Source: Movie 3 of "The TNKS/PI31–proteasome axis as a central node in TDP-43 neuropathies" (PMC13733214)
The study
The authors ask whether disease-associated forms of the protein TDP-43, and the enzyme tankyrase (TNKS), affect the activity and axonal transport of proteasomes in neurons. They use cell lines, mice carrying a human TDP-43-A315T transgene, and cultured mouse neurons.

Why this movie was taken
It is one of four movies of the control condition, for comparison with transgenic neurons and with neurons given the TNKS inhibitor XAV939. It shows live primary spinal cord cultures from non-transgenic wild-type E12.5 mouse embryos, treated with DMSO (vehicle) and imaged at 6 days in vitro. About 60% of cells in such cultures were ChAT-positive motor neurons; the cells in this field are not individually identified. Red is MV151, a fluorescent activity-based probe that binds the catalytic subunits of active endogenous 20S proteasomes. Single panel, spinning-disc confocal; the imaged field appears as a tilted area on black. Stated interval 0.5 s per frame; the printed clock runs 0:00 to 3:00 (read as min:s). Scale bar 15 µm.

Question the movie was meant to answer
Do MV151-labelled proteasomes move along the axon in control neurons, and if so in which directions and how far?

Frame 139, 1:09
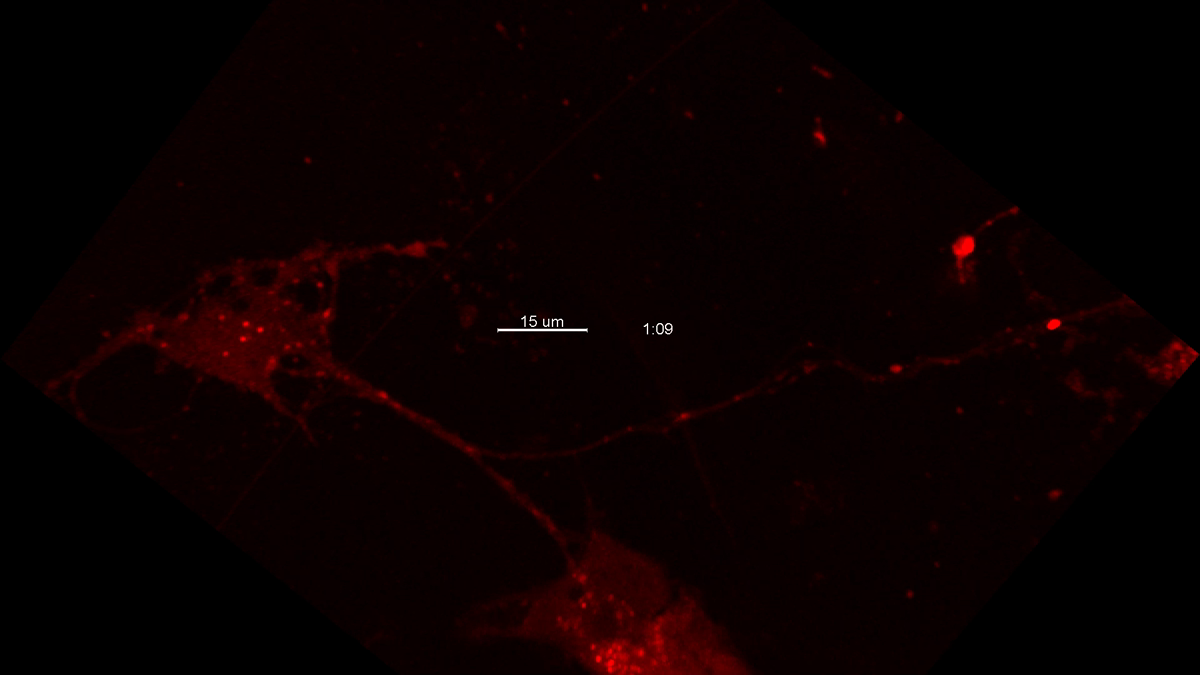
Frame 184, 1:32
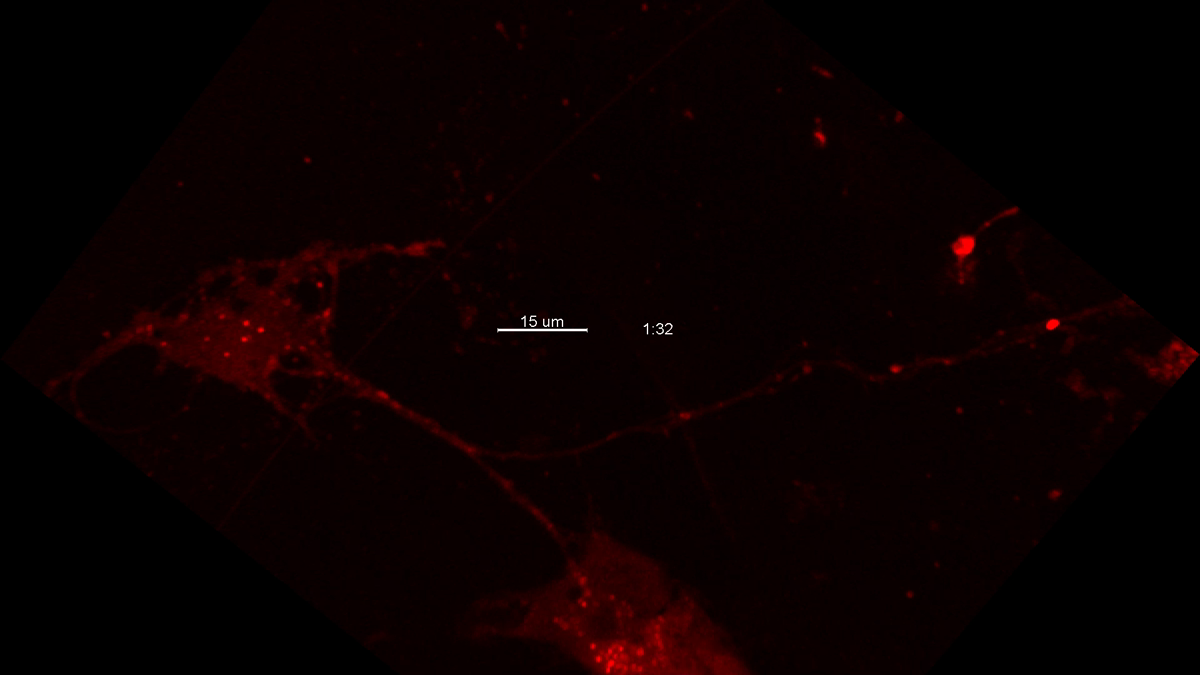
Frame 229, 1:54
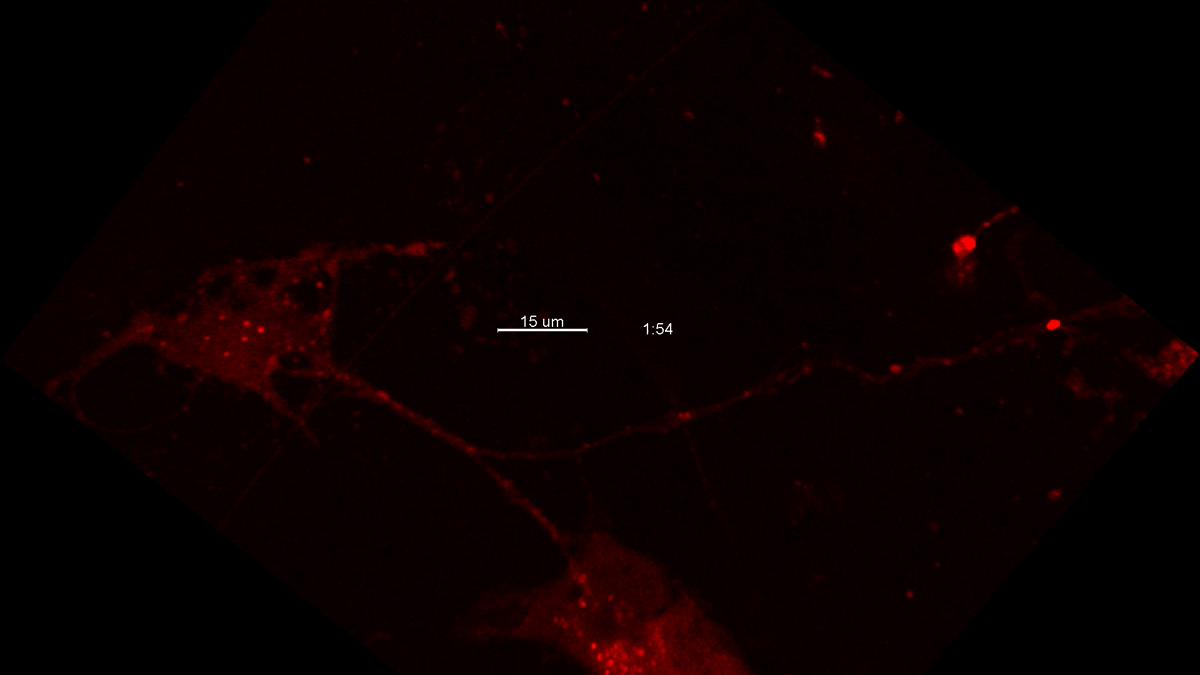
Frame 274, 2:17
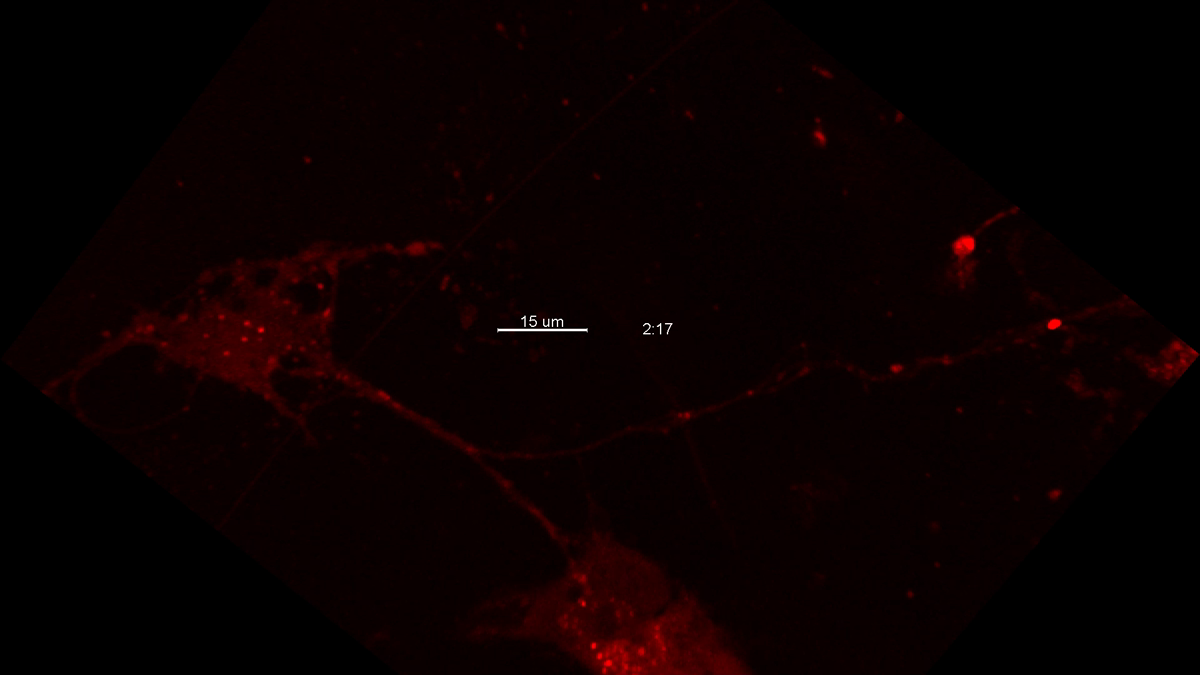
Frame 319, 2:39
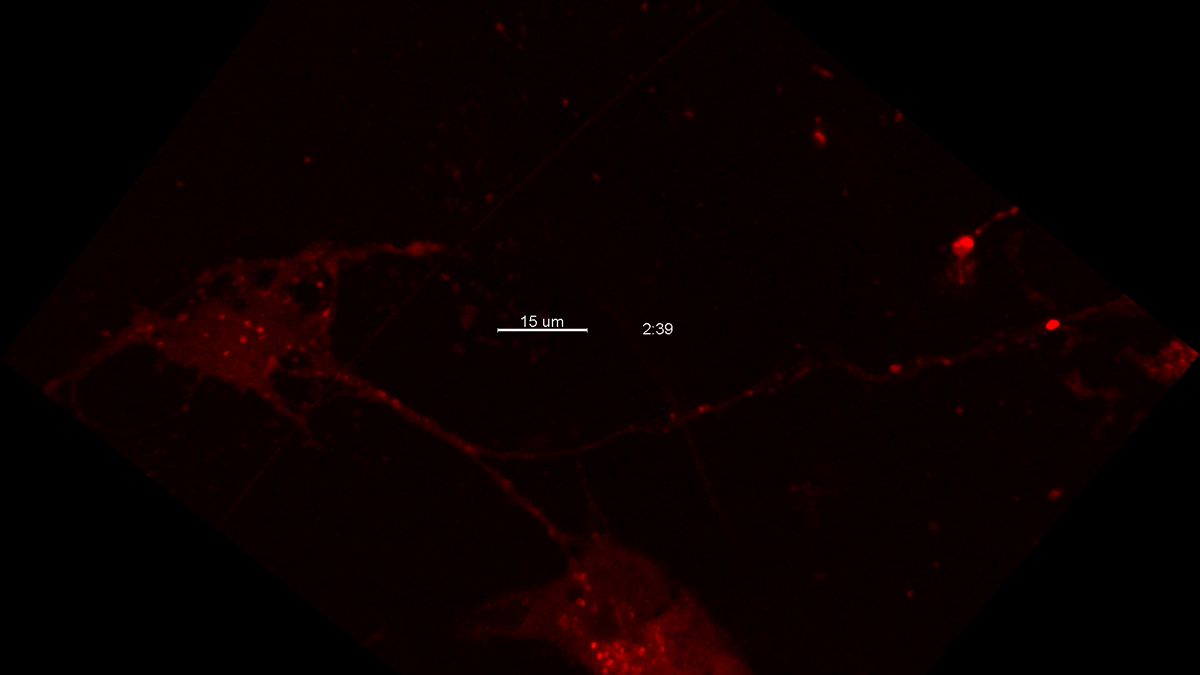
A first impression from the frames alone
Two separate parking sites capture and release proteasome puncta at nearly the same times. Frames and tracked notes: a thick-neurite punctum ends beside a stationary neighbour at about 1:06, and a punctum beside that neighbour steps away from the soma at about 2:22. At the midway cluster, a traveller arrives at about 1:09 and the cluster parts at about 2:23. Dwell is therefore about 75 s at both sites. Established knowledge: calcium transients can arrest some axonal cargo through motor adaptors, and spontaneous activity is expected in such cultures. Inference: a cell-wide signal could gate anchoring or motor engagement of proteasome carriers at several sites at once. Two coincidences in one movie are weak evidence, and the released particles may not be the captured ones.

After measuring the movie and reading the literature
Two particle parking spots match, probably by chance
In one film of cultured nerve cells, moving proteasome particles stop beside parked ones at two places about 55 µm apart and both groups separate over a minute later at nearly the same moment, but none of the four other tracked particles on the longer branch changed its movement then, so chance is the likeliest reason.

The decisive test, calcium imaging with and without TTX in one identified cell, cannot be run on these files, and one measurement leans towards the first reader. I still judge the coincidence to be chance.

What is seen: one pair of sites in one movie. A travelling proteasome punctum merges with a stationary one in the thick neurite at 1:02-1:03, and another merges with the midway cluster at 1:08-1:11. Both places part at 2:22-2:25, 55 µm apart along the path. Debris shows no focus or stage jump.

"Capture and release" is not established at either site. At the midway cluster the long-term resident leaves, taking about 60% of the light, though the arrival had added about a tenth; the probable guest drifts back. In the thick neurite the arriving and leaving puncta differ in brightness and identity is lost during the merge.

Timing depends on what is counted. Against all 45 starts, stops and reversals on the long process, a match like this is ordinary: joint chance 0.15-0.41. Against only merges and partings, a class I defined after seeing the data and with very few members, it is unusual: 0.011-0.026. That result is uncorrected for the many pairings a viewer could have noticed. The match also rests wholly on the midway site; no other long-process event lies near the thick-neurite departure.

A cell-wide gate should move more than two sites. Of the four other tracked long-process puncta present at frame 288, none changed state within 5 frames. Across the 51 events, the neurites are no closer in time than after shifting (p=0.40) and events are not clustered (p=0.60). The clustering test would catch 30% locked events (86% power) but not 10% (13%). Two of two other controls tested this way are unclustered; a cruder energy test gave 2 nominal hits in 19 pairs, in a movie with too few events on one neurite to check well. Movie 4 had only that cruder test.

A keyframe falls on frame 289 and event phases are uneven in this movie (p=0.015), so coding may sharpen the joint departure. The thick neurite runs between two somata, so a shared cell is unproven.

Nearest known: stationary cargo impedes moving cargo (review); calcium arrest is known for mitochondria. The paper describes stationary, oscillatory and motile proteasomes; all six supplement pages lack event timing, and Figs 8-9 were unavailable as images. Chance about 82%; shared signal about 5%.

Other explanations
1) Cell-wide signal (such as calcium). For: near-joint departure, strict-class chance 0.011-0.026. Against: 0 of 4 other tracked long-process puncta responded at frame 288; event tests negative in 3 of 3 movies tested; no reporter; the thick neurite runs between two somata, so one shared cell is unproven. About 0.05.
2) Codec gating of apparent onset as main reason for the close departures. For: keyframe every 12 frames, including frame 289; uneven event phase in this movie (chi-square 23.6, p=0.015). Against: Movie 1 looks even; motion between keyframes is continuous in the zooms; it cannot explain the arrivals. Sole cause about 0.06, though it may sharpen a chance match.
3) Mechanical tug or local coupling. For: a few neighbouring landmarks shift 1-2.5 px, and the large punctum at x,y 1052,323 moves about 2 px at frames 293-306. Against: shifts have no common direction and are far smaller than the released bodies' movement. About 0.05.
4) Focus or stage jump. Against: immobile debris steady to about 0.5 px at frames 133-139 and 285-287; only field jump is one frame near 101. About 0.02.

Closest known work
Nearest on mechanism: PMC6823667 (opened in passages), a review: stationary cargo can impede any moving cargo that meets it; proteasomes can travel with membrane organelles via PI31. Same: pausing beside parked cargo. Differs: not MV151 puncta, no synchrony.
PMC13733214 (opened): same movies, stationary/oscillatory/motile proteasomes; no cross-site timing in passages read.
PMC9718525 (opened in passages): NPY organelles pause at synapses; calcium activity in vivo raises speed. Differs: cargo, measured calcium.
PMC3767916 (opened in passages): calcium arrests mitochondria through Miro1. Differs: mitochondria.
PMC10645962 (abstract opening only): unlabelled cargos meet blocked roads and jams.
Left as new: only the one coincidence in timing, which is not shown to exceed chance.

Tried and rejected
Went against my reading: strict merge/parting chance 0.011-0.026; motion-energy correlations below 0.05 in 2 of 19 neurite pairs (Movie 1 A-D p=0.00, B-D p=0.04), about one expected; event-level test of those pairs gave p=0.67 and 0.10, but neurite D has only 3 events, so that is weak; Movie 1 A-B event test p=0.09. Removing the midway-site events leaves no long-process event within 15 frames of the thick departure at 285, so the match rests on that site alone and is not background crowding at that instant.
Rejected: focus/stage jump, neurite-wide tug. Movie 2 pairs A-C and A-D were negatively correlated; its event phases also look uneven (not tested).
Limits: tracks seeded by hand on kymographs, so event counts are approximate; faint events missed; start and stop of one particle are not independent.

